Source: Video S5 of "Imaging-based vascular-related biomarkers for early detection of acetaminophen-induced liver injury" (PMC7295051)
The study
The authors examine how an APAP overdose affects endothelial cells and hepatocytes, using mice, cultured human endothelial cells and imaging of the liver circulation.

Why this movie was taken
It is part of a 2D Matrigel tube formation assay, in which mixed endothelial cells may assemble into vessel-like networks (pseudovessels). Human endothelial colony forming cells (ECFC) expressing GFP (green) are mixed with human umbilical vein endothelial cells (HUVEC) labelled with CellTracker Red CMTPX (red); yellow is where the two signals overlap. This is the 20 mM APAP condition; untreated and 40 mM cultures were filmed separately. Single panel, live Olympus IX81 microscope, 37 °C, 5% CO2, one image every 30 min up to 12 h (25 frames). No clock or scale bar is visible in the two frames seen. The identity comes from file order and the supplementary caption; the main text groups the video numbers slightly differently, so the treatment is not fully certain.

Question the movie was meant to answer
How do the mixed green and red cells arrange themselves over 12 h with 20 mM APAP, and do they form pseudovessels?

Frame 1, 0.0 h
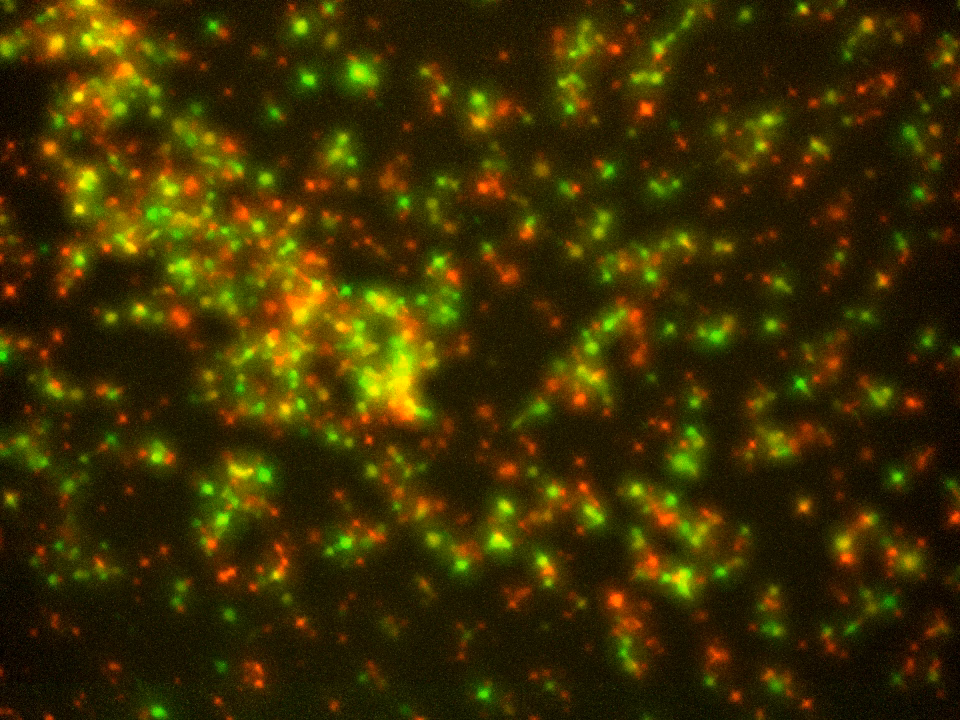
Two kinds of human endothelial cell, GFP-expressing ECFC and CMTPX-labelled HUVEC, share a bed of Matrigel, a laminin-rich basement membrane gel. On such gels, endothelial cells normally attach through integrins, spread and pull the matrix together with actomyosin force as they assemble into a network (PMC6327038). Within hours they join through VE-cadherin contacts into cords enclosing cell-free meshes, the pseudovessels. The treatment is stated for the HUVEC, presumed here to be at 20 mM APAP; whether the ECFC are also exposed is not said. The assay therefore asks whether treated HUVEC can still build with ECFC. In hepatocytes, CYP enzymes turn APAP into NAPQI, which depletes glutathione and injures mitochondria; how far these endothelial cells do the same cannot be judged here.

At this point the cells have settled but not built a network. Most are still compact and rounded, single or in small clumps, with only a few elongated cells or short chains. One large, uneven aggregate holds many cells, probably from seeding density or early clumping. ECFC and HUVEC are intermingled throughout, with no sign of sorting by type. Where both labels coincide, mainly in the thick aggregate, cells are probably stacked or blurred together in widefield, so this is not evidence of fusion. Rounding is expected soon after plating and cannot yet be blamed on APAP.

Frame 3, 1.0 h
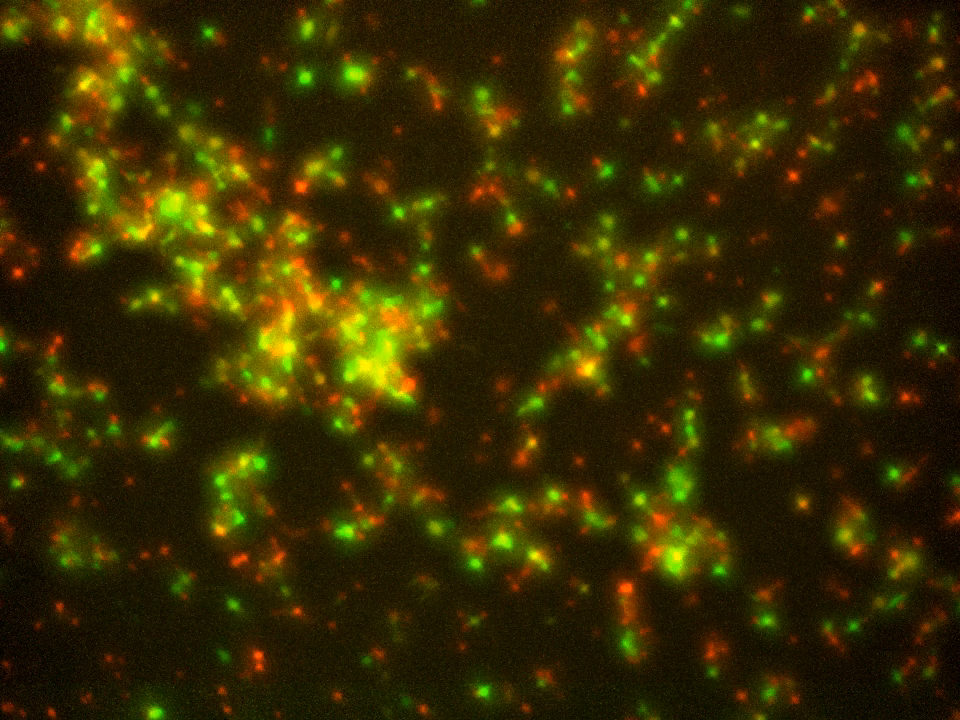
The endothelial cells have begun gathering. Neighbours draw together into tighter clumps and short cords, and the cell-free spaces between them become clearer. The large aggregate condenses into denser knots with emptier margins. To its right, a loose oblique group lines up into a more continuous strand, and lower down an open loop of cells closes into a compact cluster, mostly within the first half hour, with a short chain leading into it. A few cells extend thin processes toward neighbours.

This speed fits actomyosin contraction, with cells pulling on one another and on the compliant gel, probably guided by matrix tension and stabilised by new cadherin contacts. ECFC and HUVEC join the same groups, so the two types still do not sort. Fewer isolated HUVEC remain in the gaps; some probably joined clumps, though detachment or loss of focus could contribute.

Presumed APAP has therefore not blocked early motility and contraction, but clumping is not yet a network, and no connected mesh of pseudovessels has formed.

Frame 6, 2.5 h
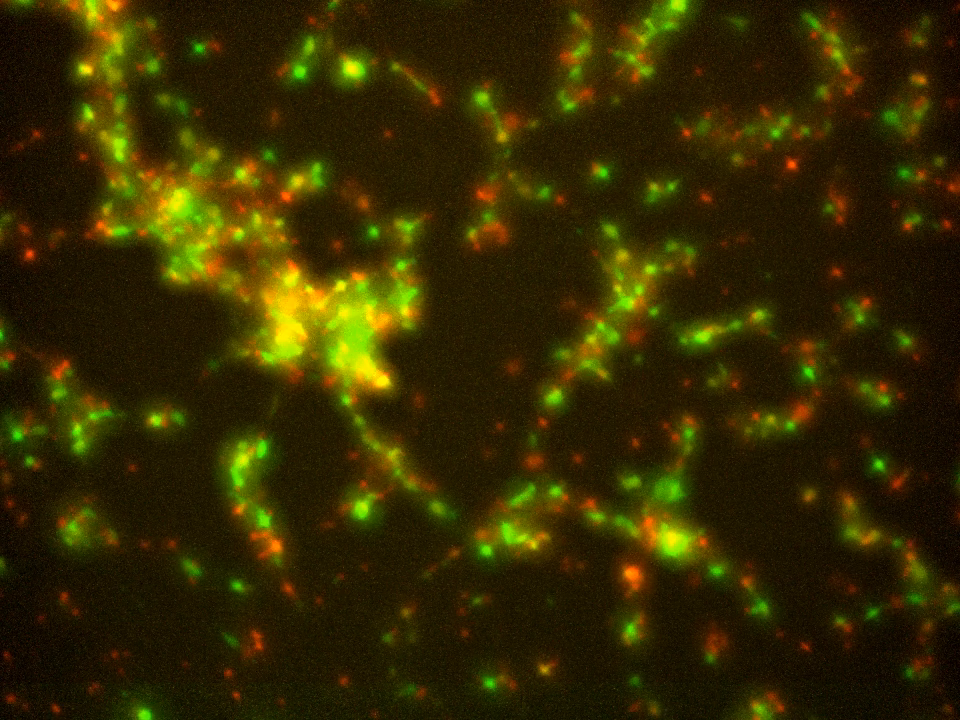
The endothelial cells are moving from clumping to building cords. Between the large aggregate and the lower central cluster, a loose scatter of ECFC and HUVEC lines up by 1.5 h and narrows into a nearly straight strand by 2.0 h, stopping just short of the cluster. That cluster also becomes linked to its right-hand neighbour, while separate groups below the aggregate join into one curved cord. Most of this alignment occurs by 2.0 h, followed by slower tightening.

Such straightening suggests tension between anchored clumps: cells probably contract against the gel, align along the strained matrix and strengthen their junctions. A faint process reaching from the curved cord toward the aggregate could be an exploratory protrusion. The aggregate itself condenses, so its stronger label overlap probably reflects stacking.

Both cell types share these cords. Presumed 20 mM APAP therefore still permits coordinated assembly, but gaps remain and the large meshes are only partly outlined.

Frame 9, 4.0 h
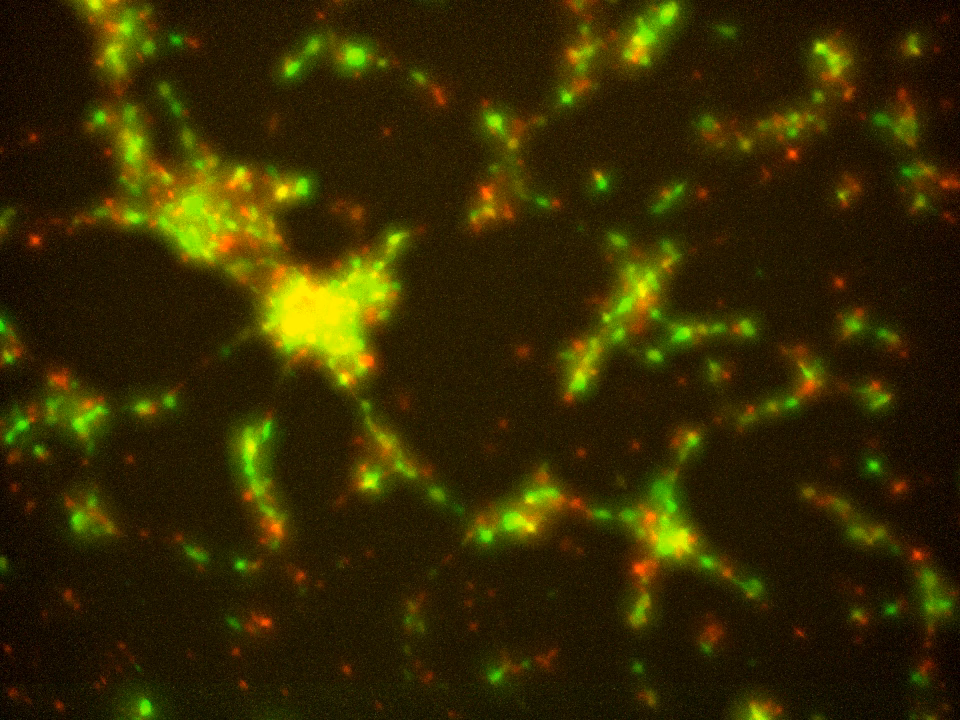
The endothelial cells are now remodelling the network under tension, strengthening some connections while others part. The aggregate's two lower lobes pull together into one dense knot by 3.5 h, then change little, leaving a narrower bridge to its upper lobe. The strand below nearly closes its gap to the lower central cluster, thinning where it leaves the knot. That cluster's right-hand neighbour becomes a compact node with radiating arms.

Elsewhere, the loose chain between the oblique strand and the central cluster separates by 3.5 h, its cells apparently drawn into both ends; the strand thickens and approaches a short cord on its right. Probably contraction outpulled weak junctions there, which need not mean APAP injury.

Reaching is active but brief. The thin process between the knot and the curved cord spans most of that gap at 3.0-3.5 h, then fades by 4.0 h. From the central cluster's free end a fine mixed chain runs down to a few ECFC and HUVEC at 3.0 h and is already thinning at 4.0 h. Another process lengthens from the knot toward the left-hand cells as they extend toward it. Assembly continues under presumed APAP, but most large meshes remain open.

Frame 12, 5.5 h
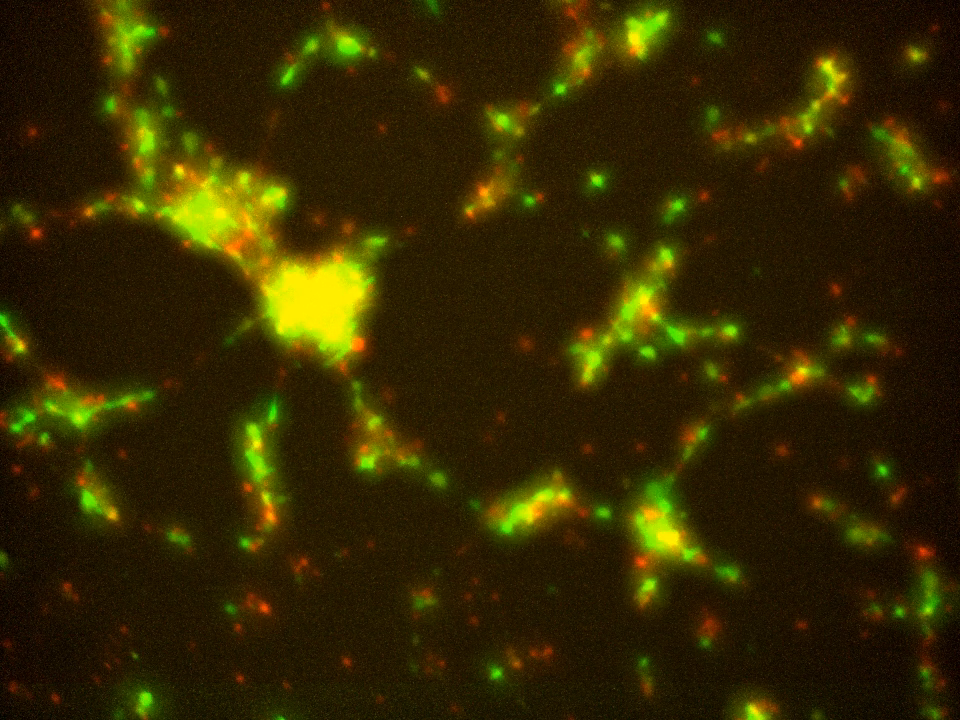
Contraction is now outpacing bridging: the endothelial cells condense into nodes faster than they connect them. The large knot draws in its upper-right arm and lower corner, steadily compacting, while the strand below shortens into its own clump by 5.0 h, hanging from the knot by a tether barely one cell wide. The central cluster also pulls in, so the nearly closed gap between them reopens, its link to the right-hand node thins to about one cell, and the fine chain below it breaks up by 5.0 h. Probably actomyosin tension exceeds what these thin contacts can hold; weaker adhesion under presumed APAP is possible but cannot be separated from normal pruning.

Joining continues locally. Two isolated cells on the left line up with the neighbouring group into a continuous arm by 5.5 h, connecting rather than merging as cells. The right-hand node's upper arm stretches toward a straightening cord. The thin process that nearly joined the knot and the curved cord has gone by 4.5 h, yet the cord's leading ECFC elongates toward the knot. The knot's thin leftward process persists without bridging. Mixed-type cords therefore remain motile and contractile, but the network is still fragmented.

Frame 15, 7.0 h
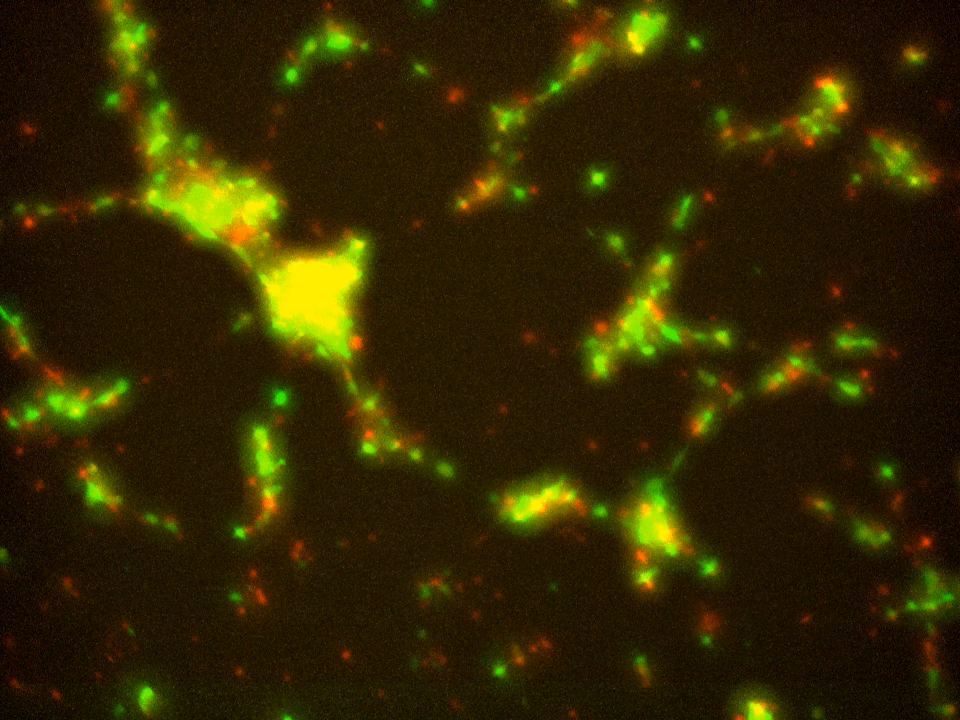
The endothelial cells are now mostly tightening existing structures, and several reaching attempts fail. The curved cord's leading ECFC, elongated toward the knot at 5.5 h, rounds up by 6.0 h and stays compact as the cord draws away from it. The knot's leftward process also shortens to a small, nearly isolated remnant by 6.0 h, and the left-hand group's pointed arm pulls back more slowly. Probably these protrusions lost adhesion or found no partner to anchor them; since the treatment is stated for HUVEC, one rounding ECFC says little about APAP.

Where anchorage holds, tension sharpens the form. The knot becomes angular, and a HUVEC at its lower tip joins the ECFC below it in the tether, which straightens and thickens by 6.5-7.0 h. The upper lobe's left arm becomes a thin, taut chain. The right-hand node's upper arm is drawn out to a fine ECFC thread by 7.0 h, while the cord beyond parts from that arm and shortens into a clump. At lower left a small cluster and an elongating group of cells approach one another. Motility persists under presumed APAP, but large closed meshes do not form.

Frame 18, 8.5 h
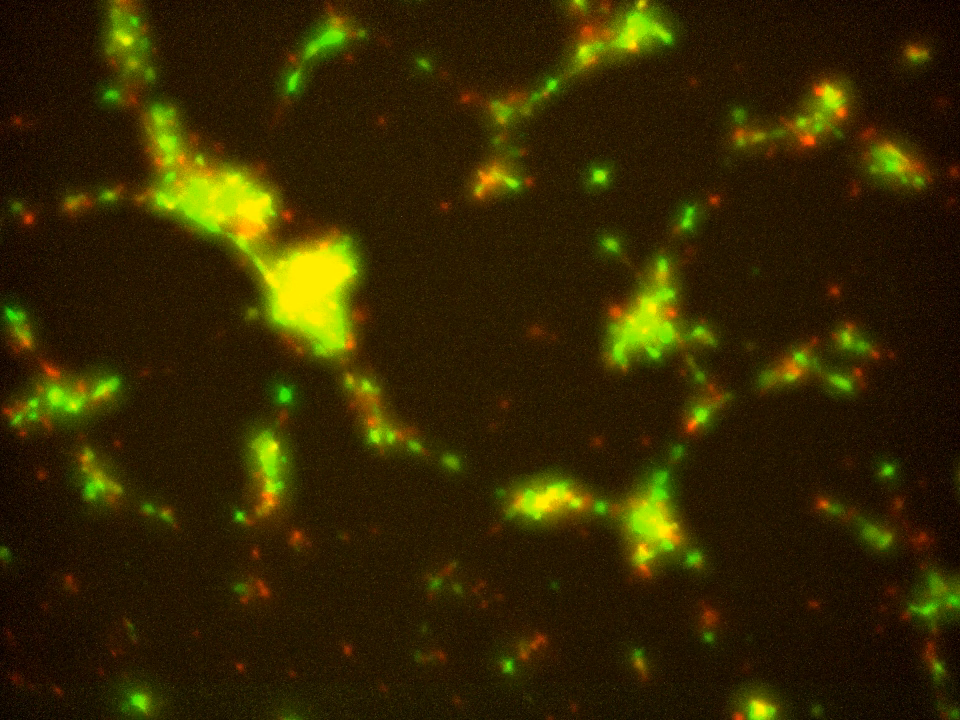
The network is now losing thin links as its nodes keep contracting. The large knot draws in its upper-right corner and lower tip. Its straight tether to the strand below parts by 8.0 h, and the strand's freed end gathers into rounded cells. The upper lobe's taut left arm becomes beaded and then breaks, leaving a few cells behind. Both losses follow visible straightening, so tension probably exceeded cell-cell or cell-matrix adhesion; APAP could weaken either, but normal pruning looks the same. The bridge between upper lobe and knot holds and straightens.

Bridging goes on at a smaller scale. The oblique strand compacts, pulling in its lower end and right arm, while an ECFC beneath it extends a fine process up to its underside by 8.0 h; with the HUVEC beside it, this cell forms a sparse chain to the short cord. The right-hand node's fine thread, a single stretched ECFC, shortens into a rounded cell in the gap. At lower left, the approaching groups have not yet joined.

The topmost cord extends a pointed end, and nearby several ECFC bodies draw together into one tapering streak. Motility therefore persists, but pseudovessel continuity is declining.

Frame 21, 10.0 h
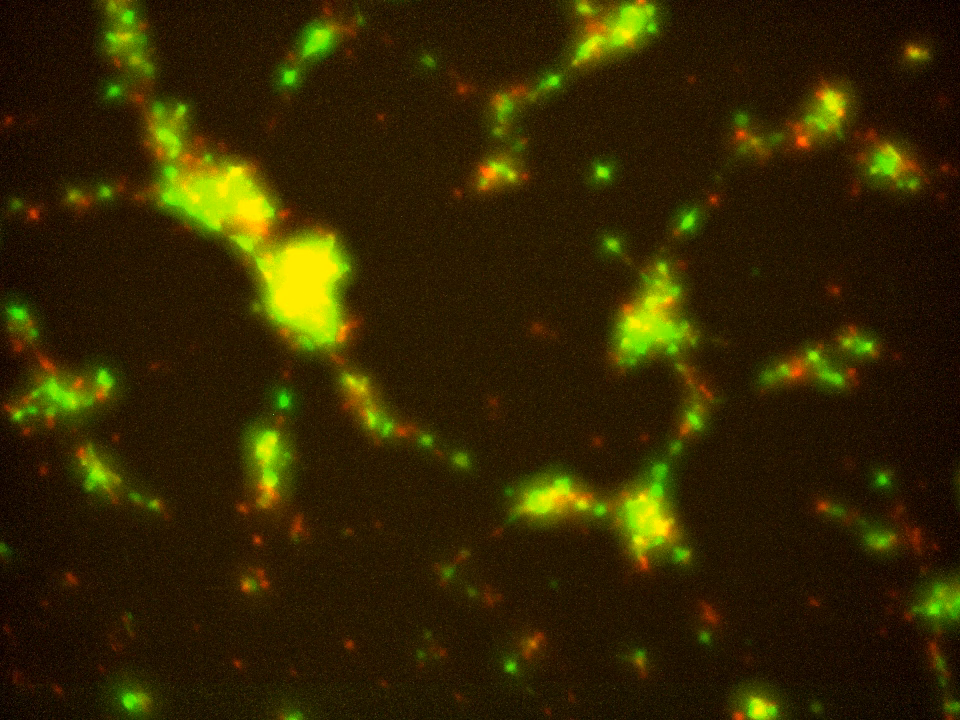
The cells are still balancing contraction against bridging, but some links now re-form. On the right, the oblique strand draws in its side arm while HUVEC line up below it. By 10.0 h they complete a slender chain through the short cord to the right-hand node, closing the gap where a rounded cell sat. Above the strand, a faint process from the upper-right cord begins to cross toward it. At lower left, the two approaching groups come to lie nearly end to end by 9.5 h, with a HUVEC reaching down from the upper one. Migration and new adhesion therefore persist, probably along gel still held under tension.

Elsewhere cells pull in. The knot rounds up and shortens its bridge to the upper lobe. The topmost cord loses its pointed end, and the ECFC streak nearby gathers into two compact bodies joined by a narrow neck. A few HUVEC lie between knot and strand, but a firm reconnection is not clear.

One longer cord has thus assembled, yet no closed mesh. In the companion culture labelled untreated, HUVEC are still largely scattered at this time, so the missing mesh here cannot be pinned on APAP.

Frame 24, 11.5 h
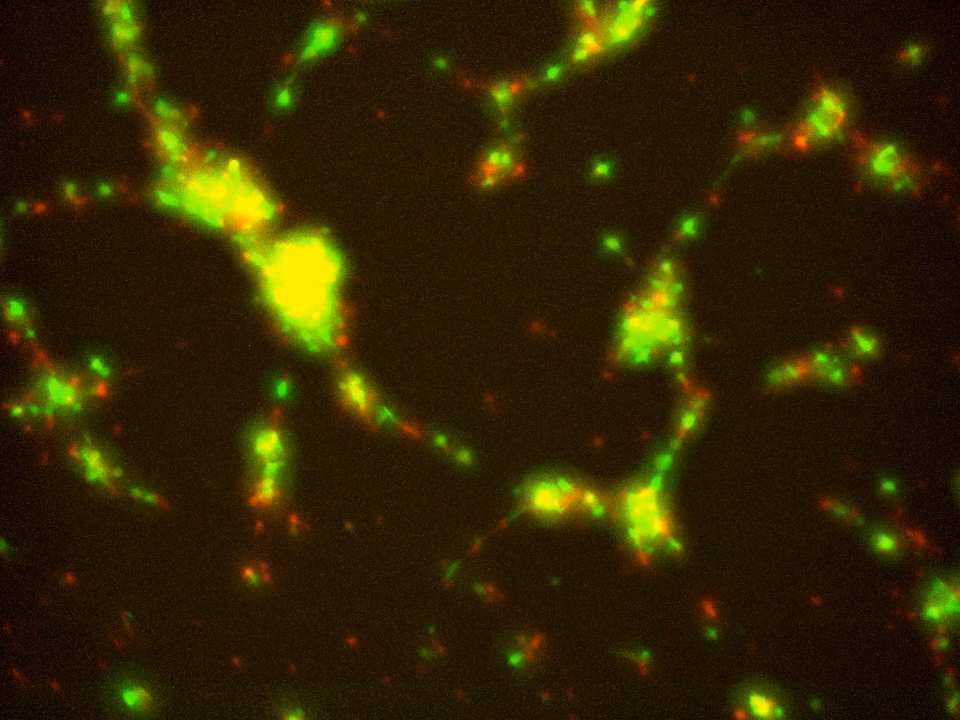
Thin contacts are again linking cells across gaps while the large nodes continue to tighten. At the central cluster's left end, a tapered ECFC process carries a HUVEC at its tip. By 11.0 h a fine CMTPX-labelled thread crosses from there to a second HUVEC, with an ECFC beyond lying in line, and at 11.5 h it still holds as a straight, fragile chain. The crossing itself is therefore HUVEC to HUVEC, and it follows roughly the route of the chain that broke up around 5 h. Above the oblique strand, the slender process from the upper-right cord becomes clearer by 11.0 h, nearly completing a beaded path between them. Cells probably follow tensed gel and use these processes to establish contacts.

The knot tapers toward the strand below while HUVEC line up along its lower flank, mostly by 11.0 h. This strengthens the case for reconnection, although a sealed junction cannot be seen. The strand still does not reach the central cluster.

The lower ECFC body at the top moves away from its neighbour, leaving a fine process between them that could be a new protrusion or the stretched remnant of their neck. Late under presumed APAP, cells remain motile, though rearrangement is now much slower than in the first hours.

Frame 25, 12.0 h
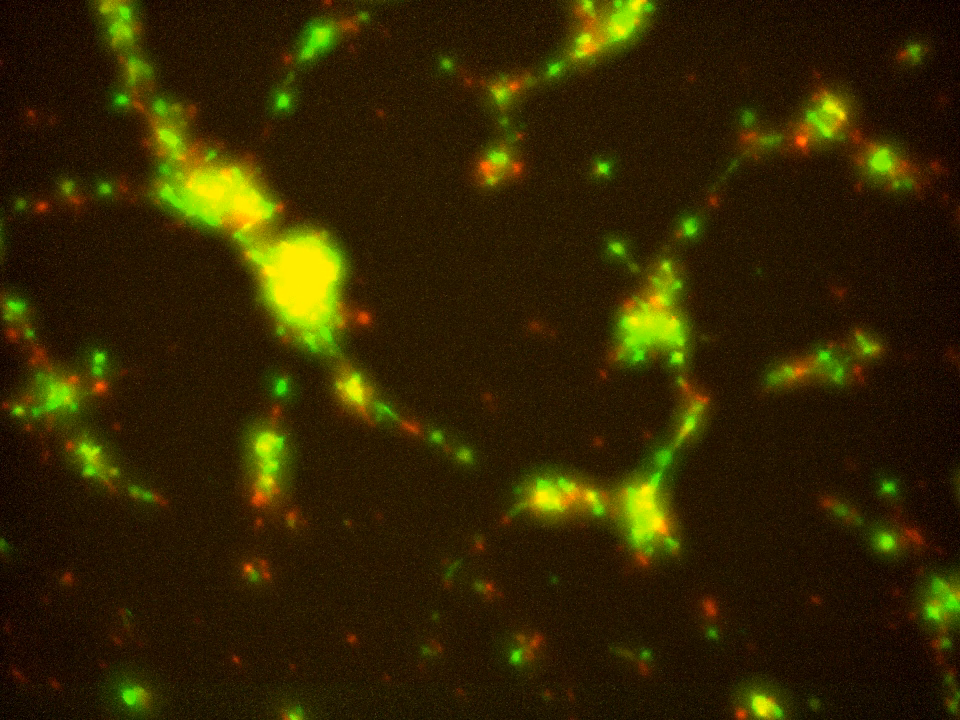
The endothelial cells end the recording still making and losing contacts. The fragile chain below the central cluster fails where the two HUVEC met: the nearer one draws back with the short ECFC process that carries it, leaving the other HUVEC and the ECFC beyond as separate cells. That link lasted only about an hour, probably because so thin a contact could not resist contraction.

The knot and the strand below do the opposite. The strand's upper body draws closer to the knot's tapered tip, making reconnection more convincing, while a HUVEC steps away from the knot's flank. The slender process toward the oblique strand persists, and a nearby single ECFC seems to extend toward that strand.

After 12 h, ECFC and presumed 20 mM APAP-treated HUVEC have built mixed nodes and cords but no closed large meshes, so pseudovessel formation is partial. The cells have slowed yet still move. In the companion culture labelled untreated the cells ended even more scattered, with many HUVEC left outside clumps, so this field gives no sign that APAP weakened assembly; with one field each and uncertain labels, it cannot exclude it.

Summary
Endothelial cells on Matrigel build networks by adhering, pulling on gel and neighbours, and joining contacts; actomyosin contraction probably powers this. At 0 h, ECFC and HUVEC are mostly rounded and scattered, beside one large aggregate. By 1.0 h they gather into clumps, and by 2.0-2.5 h mixed cords straighten between groups. From about 3.5 h contraction outpaces bridging: the aggregate's lower lobes condense into one knot, and by 5.5 h the nearly closed gap between the strand below it and the central cluster has reopened. At 7.0 h links are taut and thin; by 8.0-8.5 h the knot's tether and the upper lobe's left arm have broken. Repair follows: by 10.0 h HUVEC and ECFC form a slender cord from the oblique strand to the right-hand node, and by 12.0 h the strand below the knot has moved back toward it. A chain below the central cluster, first present around 3 h, re-forms at 11.0 h but fails by 12.0 h. Cells remain motile throughout, but their typical movement per half hour falls to less than half of its early value.

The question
The mixed cells form partial pseudovessels: compact nodes and short cords containing both ECFC and HUVEC, but no closed large mesh. Cord building shows at 2.5 h, node condensation and thin links at 7.0 h, the longest new right-hand cord at 10.0 h, and persistent open gaps at 12.0 h. Presumed 20 mM APAP treatment of the HUVEC therefore does not abolish motility, contraction or bridging. Of the three HUVEC films, this one assembles most: at 12 h it holds about 70 separate cell groups, against about 190 in the culture labelled untreated and 135 in that labelled 40 mM, from similar starting coverage, and its cells move at least twice as fast in the first hours. That is not the order expected if APAP simply weakened assembly. Local density, cell batch, field choice or swapped labels could explain it, so neither harm nor benefit can be claimed. Closed meshes do form in the paper's film of ECFC with untreated SK-HEP-1 cells, so the assay can show them. Widefield images also cannot show lumens, junctions or cell death.

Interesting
1. Lost connections can return along similar paths, as between knot and strand (parted by 8.0 h, close again at 12.0 h) and below the central cluster (broken up around 5 h, crossed again at 11.0 h). Strained or aligned gel may guide returning cells. The pattern is moderately clear, its cause speculative. Test with fluorescent matrix or embedded beads, and by cutting cords with a laser.

2. Some links straighten and thin before parting while nodes compact, suggesting that contraction can exceed adhesion. On a fibrous gel, blocking myosin II prevented endothelial networks from forming at all (PMC6327038), so contraction may both build and break cords. I am fairly confident of the sequence, but not of the mechanism or any APAP effect. Test with low-dose blebbistatin, VE-cadherin and integrin imaging, and traction measurements across doses.

3. ECFC and HUVEC stay intermingled, suggesting compatible adhesion, and both reach: an ECFC process meets the oblique strand at 8.0 h, while HUVEC complete the right-hand cord at 10.0 h and span the late chain at 11.0 h. In the culture labelled untreated, many HUVEC instead stay outside the clumps, so HUVEC recruitment may separate good fields from poor ones. Confidence is high for mixing and low for why recruitment differs. Test with replicate wells, swapped labels, a viability dye and varied cell ratios.

